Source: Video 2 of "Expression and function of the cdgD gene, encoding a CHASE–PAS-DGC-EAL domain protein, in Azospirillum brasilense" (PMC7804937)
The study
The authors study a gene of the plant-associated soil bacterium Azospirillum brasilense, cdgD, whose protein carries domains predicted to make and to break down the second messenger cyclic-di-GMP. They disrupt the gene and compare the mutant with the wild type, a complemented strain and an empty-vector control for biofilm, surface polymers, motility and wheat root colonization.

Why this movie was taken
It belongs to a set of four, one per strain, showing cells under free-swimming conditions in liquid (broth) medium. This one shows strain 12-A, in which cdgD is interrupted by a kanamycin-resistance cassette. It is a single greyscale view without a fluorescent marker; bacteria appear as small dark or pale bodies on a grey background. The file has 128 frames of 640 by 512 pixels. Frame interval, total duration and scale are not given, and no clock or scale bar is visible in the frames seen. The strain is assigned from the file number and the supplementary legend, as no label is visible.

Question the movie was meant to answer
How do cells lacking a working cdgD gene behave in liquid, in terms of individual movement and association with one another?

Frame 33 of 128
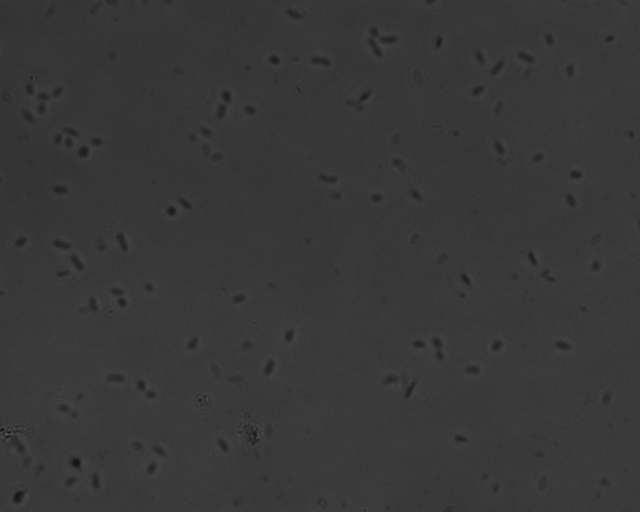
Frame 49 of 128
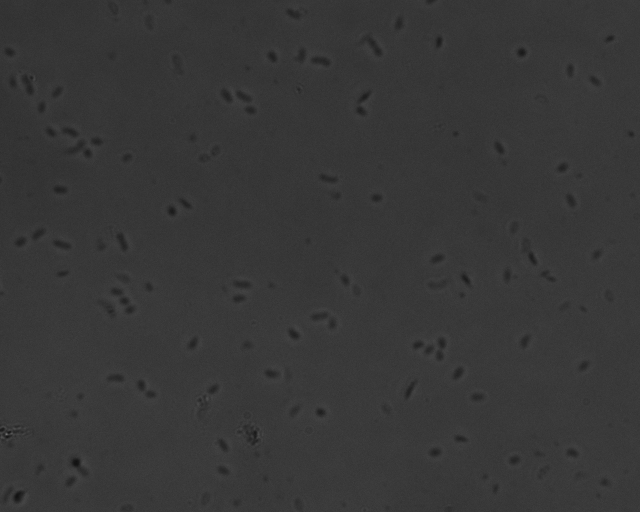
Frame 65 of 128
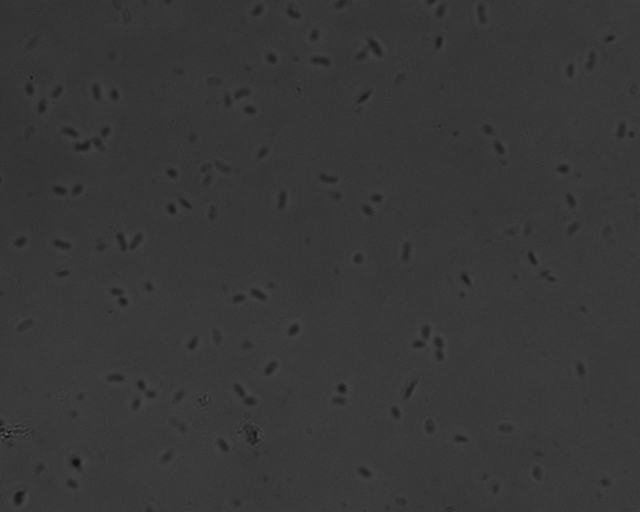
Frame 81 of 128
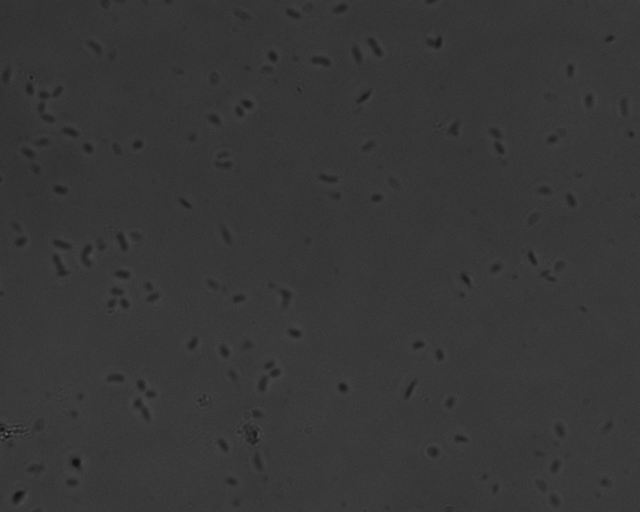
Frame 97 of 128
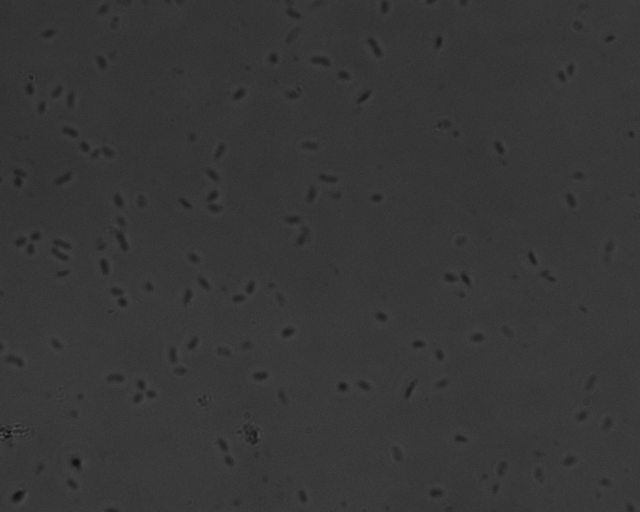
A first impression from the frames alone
A pale, out-of-focus pair or small cluster stays at one site for over 100 frames. Seen: a single pale ring-like cell is near this site at frames 11-19. From about frame 22, two or more pale cells appear there in nearly every sampled frame (unclear at 97-102). Their relative orientation and number change, with star-like sets of about four cells at frame 109 and three at frame 113. The notes treat pale cells as passing swimmers at another depth, but free swimmers would not keep returning to one spot. Inference: this could be a small cell-to-cell aggregate hanging off the sharp focal plane. Or it could be one tethered, fast-wobbling cell recorded twice per frame. An aggregate would weaken the statement that the mutant shows no lasting association apart from the held cells.

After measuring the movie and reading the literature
Mutant bacteria gather at one spot, changing number
In one recording of soil bacteria lacking the gene cdgD, one to four cells stay at a single spot for nearly the whole eight-second clip while their number keeps changing, but the recording cannot show whether they stick to one another or only to the same spot.

The cdgD mutant was filmed to show how cells without this c-di-GMP gene behave in liquid. The paper says wild-type cells slowed and began to form small flocs while mutant cells kept moving. The first reader noticed a spot in the mutant movie that pale cells seemed never to leave.

Two limits come first. I could not follow individual cells from frame to frame, so joining and leaving are inferred from counts. And the tests for cells being bound to each other were weak or negative: spacing in the pair stretch was slightly more regular than chance at that site (p=0.04), but its spread was not (p=0.58), nor did the two cells sit opposite each other more than expected (p=0.55).

The gathering itself is real. At (215,160), at least two cells are present in 99 of 128 frames, against about 3% of frames in control windows free of fixed cells; none of 8,520 overlapping control windows matched it. The number changes: two in 35 of 37 frames at 20-56, three or more in 8 of 9 at 108-116, and mostly a single rod at 91-107. Cells are there from frame 1, and not all are pale. At 15 frames per second this is about 8 s. Some third bodies may be passers-by, since a swimmer crosses a matched window in about 20% of frames.

One cell recorded twice is excluded by the single-cell stretches. A rigid doublet is unlikely: spacing SD is 4.0 px against 1.1 px in a C-40A pair chosen because it looked rigid. What remains is a small clump round a held cell (about 50%) or separate tethering to one sticky spot (about 35%).

It is not unique. In the same movie a group of about eight cells dwindles and regains members, and a held cell acquires partners. Such sites occur in 2 of 3 other movies: WT, with larger star-shaped groups, and C-40A. C-56A has none, but it has no fixed cells either, so focus may explain that.

The paper's text does not mention mutant clumps, but Fig. 4a shows compact groups of about five or six 12-A cells at 48 and 72 h, beside much larger WT groups. Clumping is known in Azospirillum; the primary papers on transient clumping could not be opened. What is left as new is only the changing cell number at a site in this mutant. A role for cdgD in clump growth is untested: one movie per strain, unmatched focus. Focal stacks and replicate fields at matched depth would decide.

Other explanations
1. Cells tethered separately to one sticky spot, no cell-cell adhesion: about 35%. For: both binding tests are compatible with it; a single held, turning cell is seen at (265,370); the site keeps one cell at frames 8-19 and 94-107. Against: number changes within seconds and star-like sets. Not excluded.

2. Flow or hydrodynamic trapping at the surface: about 7%. Untested.

3. Independent swimmers crossing by chance: about 3% for the whole event. Against: checks. But background crossings put a cell in a matched window in about 20% of frames, so some third bodies, such as the dark cell near frames 57-62, may be passers-by. Three or more in 5 of 19 frames at 72-90 is what passers-by alone could give.

4. A rigid or dividing pair: about 3%. Against: separation 13.4 px, SD 4.0; a C-40A pair, chosen because it looked rigid, gave 16.4 px, SD 1.1.

5. One wobbling cell recorded twice per frame: under 2%. Against: single images in frames 8-19 and 94-107, three or four bodies elsewhere, fixed cells never doubled.

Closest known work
Nearest opened: PMC7804937 itself. Same: Fig. 4a shows small 12-A groups and the text reports WT flocs. Left as new: that at one site in the 12-A movie cell number goes up and down over about 8 s.

PMC8561660 (opened): says Che1 mutations affect clumping and cites 'Swimming motility plays a key role in the stochastic dynamics of cell clumping' (2013). Same: clumping in Azospirillum as a motility-linked behaviour. Differs: chemotaxis genes, not cdgD.

PMC6406031 (opened): cells clump and lose motility at high oxygen. PMC8100600 (opened): cell clustering within swarming colonies. PMC8564387 and PMC9683572 (opened): other cdg genes; no clump movie in the passages read. PMC7568532 (opened): Caulobacter rosettes carrying motile members; different organism.

Not openable, known only from titles in reference lists: PMC3434747 (transient cell-to-cell clumping, 2012), PMC4573731 (chemotaxis control of transient cell aggregation, 2015), PMC2565992 (2008), PMC4644645 (2015). They may already describe these dynamics.

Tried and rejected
First blob detector missed plainly visible cells; discarded and replaced by one checked by overlay and on a C-40A pair. Rejected: chance crossing for the whole event, double recording, rigid doublet. Not supported: opposed placement of the two cells (p=0.55) and narrower spread of spacing (p=0.58). Ranking strains by clumping was not accepted: fixed dark cells in view number 48 (12-A), 5 (WT), 0 (C-56A), 46 (C-40A), so focal depth seems to differ, and some WT sites sit on debris.

